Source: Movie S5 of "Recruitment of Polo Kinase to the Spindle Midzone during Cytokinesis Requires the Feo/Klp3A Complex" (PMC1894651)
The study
The authors film GFP-tagged Polo kinase in living Drosophila S2 cells (DMEL strain) and use RNA interference against individual kinesins and microtubule-associated proteins to test which of them affect where Polo is found during cell division, especially cytokinesis.

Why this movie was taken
It is the klp3A RNAi case. Klp3A is a kinesin, the fly homologue of mammalian KIF-4. Cells stably expressing Polo::GFP were treated with dsRNA against Klp3A for 72 hours (knock-down is partial) and filmed from prometaphase. Single greyscale channel: bright signal is Polo::GFP; DNA and microtubules are not separately labelled. One panel; parts of neighbouring cells are visible at the edges. Each frame is a maximum intensity projection of 10 spinning disk confocal sections 1 µm apart, 100x lens, 25°C. One frame every 30 s, 50 frames, so about 25 min in all. No clock or scale bar is printed.

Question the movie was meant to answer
When Klp3A is reduced, where is Polo::GFP found in the cell as it goes through division, and does its distribution on the spindle change over time?

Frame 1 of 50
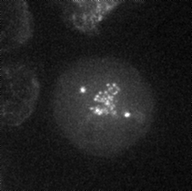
Polo is a mitotic kinase that works by docking on different structures in turn. In fly cells it is known to bind centrosomes, where it promotes pericentriolar material build-up, and kinetochores, where it helps regulate microtubule attachment. After anaphase onset it normally moves to the central spindle, the overlapping antiparallel microtubules between the separating chromosomes, where it helps set up cytokinesis. Klp3A, like its relative KIF4, is a motor that binds chromosomes and organises these overlaps. The experiment asks whether Polo still makes that journey when Klp3A is depleted, bearing in mind that some Klp3A probably remains.

The central cell is in late prometaphase or metaphase. Polo::GFP is concentrated in two intense spots on opposite sides of a cluster of small foci, most likely the two separated centrosomes and the kinetochores between them. The kinetochores form a band across the spindle that is wider than it is deep. It looks loose, but its spread along the spindle, relative to the pole-to-pole distance, is about the same as in two other Polo::GFP cells of this study, the control and the wild-type sequence, late before anaphase. The spindle is evidently bipolar, although its microtubules are unlabelled and carry little detectable Polo. The rest of the kinase is spread diffusely through a rounded cell, as expected in mitosis. Nothing here yet reveals a Klp3A defect; the informative stage will be anaphase and after.

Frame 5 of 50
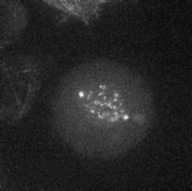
The chromosomes are moving along the spindle, and this may be the first step of anaphase. For the first minute the kinetochores stay in a cluster between the poles. They then loosen, and by the last 30 s they have spread along the spindle axis, some almost reaching each centrosome while others remain midway. The centrosomes stay about the same distance apart, so the kinetochores are moving within the spindle rather than being carried by its elongation.

Near-simultaneous spreading toward both poles suggests sister chromatids separating, but without a DNA label or a clear gap between two sets, unaligned prometaphase chromosomes being pulled poleward remain possible. The cluster looked loose beforehand, but control cells enter anaphase from kinetochore clusters just as broad, so this is no sign of failed alignment.

Kinetochore Polo has weakened by roughly 30% in total, more than the centrosomes, so bleaching alone is unlikely and Polo is probably leaving kinetochores. The control cell loses it at the same transition. The cell is still round, with no Polo band at the midzone, so Klp3A's role is not yet tested.

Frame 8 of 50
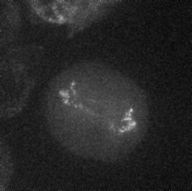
Sister chromatids have separated, so this is anaphase, settling the doubt in the last note. Within 30 s the kinetochores form two sets with a clear gap between them. They close on their poles (anaphase A) while the centrosomes move steadily apart, by about 50% in 90 s (anaphase B). Partial loss of Klp3A has therefore not prevented spindle elongation here, probably driven by sliding of antiparallel microtubules.

Polo still marks the clustered kinetochores, but each focus is dimmer than before separation, so Polo continues to leave them gradually while crowding near the poles keeps the clusters bright. The centrosomes have also become less distinct. Their own peaks have fallen by about a third, so Polo is probably leaving them too, besides merging with nearby kinetochores in projection.

Faint Polo foci trail between the two sets, and by the last frame thin streaks extend from one set toward the midzone. These may be Polo beginning to load onto interpolar microtubules, or lagging, stretched chromatids; without tubulin or DNA labels I can't tell. The cell has no furrow and no compact midzone band yet.

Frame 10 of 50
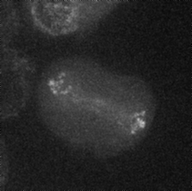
The spindle is still elongating in anaphase B, and Polo is beginning to appear on the microtubules between the separated chromosomes. The two kinetochore sets move about 30% farther apart in 60 s, and the cell lengthens along the same axis. One flank dips slightly near the equator by the last frame, possibly the first sign of a furrow, but the opposite flank shows no matching indentation.

The trailing foci and the thin streak fade or rejoin their sets, and a broader, fibrous Polo haze then spans the gap, slightly stronger near its middle. This makes lagging, stretched chromatids less likely than kinase binding interpolar microtubule bundles. Kinetochore Polo is somewhat dimmer but still dominant, so any transfer has only begun.

Polo can therefore reach the interpolar region after partial Klp3A depletion, but not in the normal pattern. In the control and wild-type cells of this study, Polo forms a narrow row of bright foci across the midzone within about 1.5 to 2.5 min of chromatid separation, while kinetochores are still marked. Here, at a similar time, it is only a haze along the fibres, which could reflect poorly organised overlaps or slow recruitment.

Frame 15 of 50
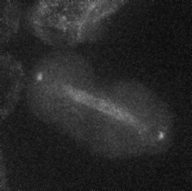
Polo has moved from the kinetochores to the microtubules between the separating chromosomes. Kinetochore foci fade over about 90 s, leaving one compact spot near each pole, most likely the centrosome. These spots are distinct again but carry only about half the Polo they held before anaphase, so the centrosomes had lost Polo as well as being hidden by kinetochores. Polo rises along the interpolar bundle as the foci fade, consistent with release and rebinding, though recruitment from the cytoplasm would look similar.

Polo is briefly stronger in a narrow zone at the middle, then evens out along a rod covering roughly two-thirds of the pole-to-pole distance. A control cell does the opposite: its band, about 8% of the pole-to-pole distance, strengthens over the same minutes. An early stage alone therefore explains the rod poorly. In human cells KIF4A depletion lengthens the PRC1 streaks that mark midzone overlaps (PMC8098747); with less Klp3A, overlaps may likewise be too long, or Polo may bind outside them.

The poles separate by about another 35%, so elongation continues. A furrow is now clear on one flank and much shallower on the other, so equatorial signalling has begun despite dispersed Polo.

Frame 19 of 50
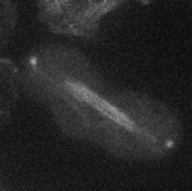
Polo keeps accumulating on the interpolar microtubule bundle, but it still does not gather into a midzone band. The rod brightens over these 2 minutes and stays nearly uniform along its length, with only faint Polo tapering toward the poles.

The centrosomes separate by about another 18% while the bright rod hardly lengthens, so it now spans about half the pole-to-pole distance. Polo is therefore probably held in a bounded zone of microtubules rather than coating everything that slides apart. That zone could be an abnormally long overlap, as expected if Klp3A normally limits overlaps, though a single cell without a tubulin label cannot prove it. At this time after chromatid separation the control cell still has a sharp band, about a seventh of its pole-to-pole distance, so simple immaturity is a weak explanation.

A fainter strand runs alongside the rod, probably a separate bundle not yet drawn in. The furrow on one flank stays clearly indented beside the rod while the opposite flank is barely indented, so cytokinesis is proceeding mostly from one side. Centrosomal Polo persists.

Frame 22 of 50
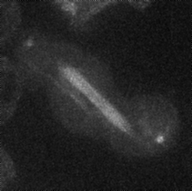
Spindle elongation has nearly stopped, and the Polo-coated bundle is becoming independent of the poles. The centrosomes separate by only about 2% in 90 s. They now stand about 1.6 times the rounded cell's diameter apart, against about 1.2 and 1.4 at the longest in the control and wild-type cells, so sliding ran further than normal here. The rod turns further than the pole-to-pole axis, so its ends no longer point squarely at the centrosomes. Its ends also look blunter as the faint Polo tapering poleward fades. Microtubules linking the bundle to the poles are probably being released or lost, as in late anaphase generally, though Polo could simply be leaving them.

Polo still covers the rod evenly. Its bright zone is, if anything, about 5% longer, so the end of sliding has not brought compaction; this fits poor overlap control under partial Klp3A loss. The separate Polo strand beside it is clearer but has not merged.

The daughter outlines are more distinct and the second flank is now indented, yet the furrow crosses about two-thirds of the way along the rod instead of at its middle. One centrosome dims only in the last frame, possibly by leaving focus.

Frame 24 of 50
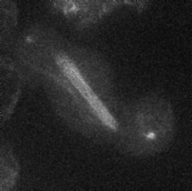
The Polo-coated bundle has come away from one pole and is shifting into one half of the dividing cell. The rod turns by about 7° while the pole-to-pole axis turns by only about 2°, which supports the earlier idea that they are uncoupling. In the last 30 s, the end beside the brighter centrosome loses its taper and draws back toward the furrow, so little of the bundle now seems to cross into that daughter. Polo could be leaving those microtubule ends, but the opposite end moves closer to its own centrosome, so the whole bundle is probably slipping.

The centrosomes also come about 4% closer over the minute, so anaphase B elongation has stopped; with the spindle no longer pushing, the cell may be relaxing slightly.

The rod stays about as long and evenly coated, so Polo still has no focused midzone. The side strand briefly converges on the rod, then becomes less distinct, and parallel lines within the rod suggest several bundles. Cytokinesis now depends on whether the off-centre furrow can gather them.

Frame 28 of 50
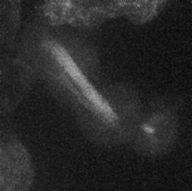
The cell is now constricting in two places, and only one of them embraces the Polo-coated bundle. Both flanks pinch in at the same level across the bundle, about 60% of the way along from its far end. This waist is the original furrow, now acting from both sides, and the cell is about 13% narrower there than 2 minutes earlier. A rounded lobe of cytoplasm swells beyond it around the bundle's near end, and a second constriction forms outside that lobe, between the bundle tip and the near centrosome, leaving that centrosome in a small outer compartment.

The outer neck has no microtubule bundle through it, so it is probably cortical contraction or a large polar bleb, not the spindle-directed furrow. A cell tilting through the projection could exaggerate the shapes.

The bundle's far end meanwhile advances until it nearly reaches the dimmer centrosome. The centrosomes also come about 8% closer over 90 s, before the dim one is lost, through Polo loss or leaving focus. Poles also approach each other after furrowing in the control cell, so this is not in itself a Klp3A defect.

Polo still shows no narrow band, and the rod is slightly longer if anything. The side strand is clear again and joins the rod near its near end. The near centrosome looks elongated, possibly through centriole separation.

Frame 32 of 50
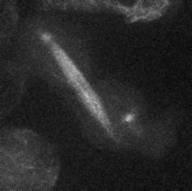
The furrow tightens across the Polo-coated bundle while the near spindle pole moves back toward it. The waist embraces the bundle from both flanks, narrows by roughly a further 15% and now crosses close to the bundle's middle, so the cell is being divided where it should be, between the two ends of the central spindle.

The near centrosome reaches the outer neck, then enters the lobe beside the bundle, leaving a fainter, shrinking outer compartment. It stays on its own side of the waist, so the poles remain partitioned. Cortical contraction probably pushes cytoplasm and pole back through the open outer neck, although tilt could exaggerate this. The centrosomes are now about 19% closer than just before the dim one was lost.

The far centrosome reappears at the rod's tip, so its earlier disappearance was more likely loss of focus than of Polo. The near one changes shape without resolving into two, so my centriole-separation idea remains unsupported. It is dimmest at the neck and then brightens, and faint rays around it in the last frame may be Polo on astral microtubules, as also appear in the control cell late in cytokinesis.

Polo's side strand largely merges with the rod, which tapers at its near end and turns by about 5°. The microtubules are therefore bundling laterally, but Polo still coats nearly the whole rod.

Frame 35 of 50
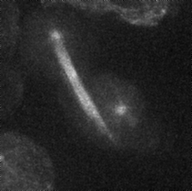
The furrow holds its grip on the Polo-coated bundle while both spindle poles are drawn together. The waist stays at about its narrowest and now crosses about 40% of the way along from the far end, so more of the bundle lies in the lobe with the near centrosome. The near centrosome moves deeper into this rounded lobe, and the outer compartment it left shrinks until little remains. Continued flow back through the outer neck explains this well, though rotation out of focus could contribute. The centrosomes come about 15% closer in 90 s, while the rod keeps its length; poles also converge on the midzone after furrowing in the control cell.

The bundle turns by about 6° and bends in the last 30 s, bulging away from the swelling lobe. It is probably being pushed sideways by the incoming cytoplasm, or compressed against the far cortex. It also narrows by roughly a quarter as the side strand disappears. Its peak brightness rises while total Polo per unit length hardly changes, so its microtubules are mainly packing together, as a constricting furrow would make them do.

Rays around the near centrosome briefly sharpen, one reaching toward the rod, supporting Polo on astral microtubules. The brightest point on the bundle now lies close to the waist, but dimmer Polo still coats the rest.

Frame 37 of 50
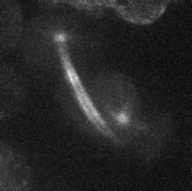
Polo is becoming brightest where the furrow crosses the bundle. A brighter patch develops about a third of the way along from the far pole, and the waist, now at its narrowest, crosses within a few percent of the bundle's length of it. The furrow therefore probably squeezes the bundle there, concentrating its microtubules and their Polo. True late focusing is possible too, but strands remain visible within the bundle and Polo still coats most of it. Polo thins next to the far centrosome, leaving it as a distinct knob.

The cell's contents also shift back toward the outer compartment, which refills after almost vanishing. The near centrosome moves toward the outer neck by roughly 8% of the pole-to-pole distance, without crossing the waist. The poles stop converging and end about 3% farther apart. A cortex contracting alternately in different places could push cytoplasm back and forth through an open neck, though a tilting cell could look similar.

The bundle bends further without breaking, consistent with a flexible microtubule bundle under side load.

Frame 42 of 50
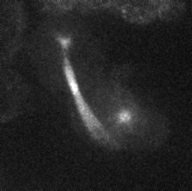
Polo is now concentrating on one segment of the bundle, in the region gripped by the furrow. The patch spreads out for a minute, then re-forms and sharpens over the last 90 s, about a third of the way along from the far pole and close to the waist. There the bundle is narrow, and it fans out toward the near pole. Total Polo per unit length is also about 25% higher than along the fanned arm, so tighter packing explains only part of the brightening and some late focusing is likely. Because dimmer Polo still coats the rest, control of Polo's extent on the bundle remains poor.

The waist itself does not keep tightening. It widens by roughly a third from its narrowest, so the furrow is probably relaxing partly, though tilt could blur it. The outer neck disappears as cytoplasm refills the outer compartment, which merges with the lobe around the near centrosome into one larger daughter compartment. The near centrosome first moves outward, then drifts back, and the poles end about 5% closer.

The link to the far centrosome thins to a thread, and short arms at that pole suggest Polo on astral microtubules. Cleavage shows no sign of completing.

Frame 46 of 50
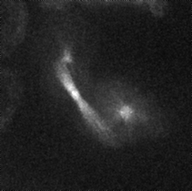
The far spindle pole is moving inward and losing its alignment with the Polo-coated bundle. Its centrosome accounts for most of a roughly 18% fall in pole-to-pole distance over 2 minutes. The thread linking it to the bundle shortens, and the pole ends up beside the bundle's tip, joined only by a faint hook. The bundle's far end is displaced sideways and looks roughly 10% shorter, so the cortex is probably pressing pole and bundle together, although tilt could add foreshortening.

Polo's bright patch persists, moving with the bundle. By the last frame it is a short, narrow waist with dimmer strands splaying to both sides. The cell outline is also narrowest close to this patch, with a cleft clearest on the flank facing the near centrosome, so the furrow probably gathers the bundle here, perhaps with late focusing of Polo. Polo still coats the arms.

The furrow holds its width but does not tighten further, so cytokinesis has stalled rather than advanced. Faint rays persist around the near centrosome.

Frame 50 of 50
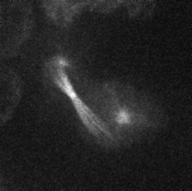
The microtubule bundle is settling into an hourglass, gathered at one waist and splaying on both sides, and Polo still coats both arms. Over these 2 minutes the waist narrows while the arm toward the near pole fans wider and resolves into separate strands. Total Polo per unit length at the waist is now no higher than in the far arm, so the bright patch is mainly local packing, although some late focusing remains possible. The cell outline is still pinched at this level, mainly on one flank, so the furrow probably holds the bundle together there.

The poles stop converging, ending about 2% farther apart. The far centrosome shifts sideways to sit over the bundle's tip again, in line with its brighter strand, so the misalignment I described was temporary. The furrow does not tighten at the waist and no compact midbody-like Polo structure forms, so cytokinesis is incomplete when filming ends.

In this cell, Polo left kinetochores and reached interpolar microtubules but never became confined to a narrow midzone band. The control and wild-type cells of this study do form one, about 8% of the pole-to-pole distance. Klp3A is therefore probably needed to restrict Polo's domain, perhaps by organising overlaps; a tubulin label and more cells would be needed to confirm this.

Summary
Polo works by docking on successive mitotic structures. At 0 min, Polo::GFP marks two centrosomes and a band of kinetochores. Kinetochores spread along the spindle by 2 min and form two separate sets by 2.5 to 3.5 min, confirming anaphase. The poles then move apart, probably driven by sliding microtubules, until about 10 min, reaching about 1.6 cell diameters. Between 4.5 and 7 min Polo fades from kinetochores and builds up along the interpolar microtubules, coating a long rod instead of a narrow midzone band. The furrow starts mainly on one flank, but by about 13.5 min both flanks pinch across the rod. This waist narrows until about 18 min, then partly relaxes. A second constriction beyond the rod briefly isolates the near pole in an outer compartment; by about 15.5 min that pole has moved back beside the rod, without crossing the furrow. The bundle bends from 17 min and ends gathered at an off-centre waist, where the cell is also narrowest. No completed cleavage is visible.

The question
The movie answers where Polo goes clearly, but Klp3A's role only partly. Polo sits on centrosomes and kinetochores (frame 1), weakens on the separating kinetochores in early anaphase (frame 8), then appears on interpolar microtubules (frames 10 to 15). Its distribution does change: the rod brightens while staying broadly even (frames 15 to 24), and a brighter patch grows from about frame 35 where the furrow crosses, ending as a narrow waist (frame 50). Polo still coats both arms. In the control movie and the wild-type sequence, Polo forms a band about 8% of the pole-to-pole distance within about 1.5 to 2.5 min of chromatid separation; here the rod spans nearly half of it. Klp3A thus seems dispensable for recruiting Polo but probably needed to confine it. Partial knock-down and one cell per condition limit this.

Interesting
1. The Polo-coated bundle outlives its links to the poles, keeping nearly its full length while the poles converge and bending without breaking (frames 24 to 37). Pole convergence also occurs in the control, but there beside a short midzone. The rod may be an unusually long, stable overlap. The behaviour is fairly certain, the cause is not. Test with tubulin and Feo (fly PRC1) labels, and photobleach tubulin to measure turnover.

2. The cell constricts in two places (frames 26 to 33), and cytoplasm and one pole move out of an outer compartment, which later refills and merges with the adjacent lobe (frames 30 to 42). The furrow also shifts along the rod from about two-thirds to one-third of its length from the far end. A dispersed midzone may fail to fix where contractility acts. Confidence is moderate, because tilt could contribute. Test with myosin II or Rho-activity reporters, a membrane marker and full z-stacks.

3. The spindle elongates further than in the two comparison cells (about 1.6 against 1.2 and 1.4 cell diameters). In human cells KIF4A depletion lengthens PRC1 streaks in the midzone, and PRC1 depletion gives longer late-anaphase spindles (PMC8098747), so Klp3A may help to stop sliding. Confidence is low from one cell. Test by tracking centrosomes in many control, depleted and rescued cells.

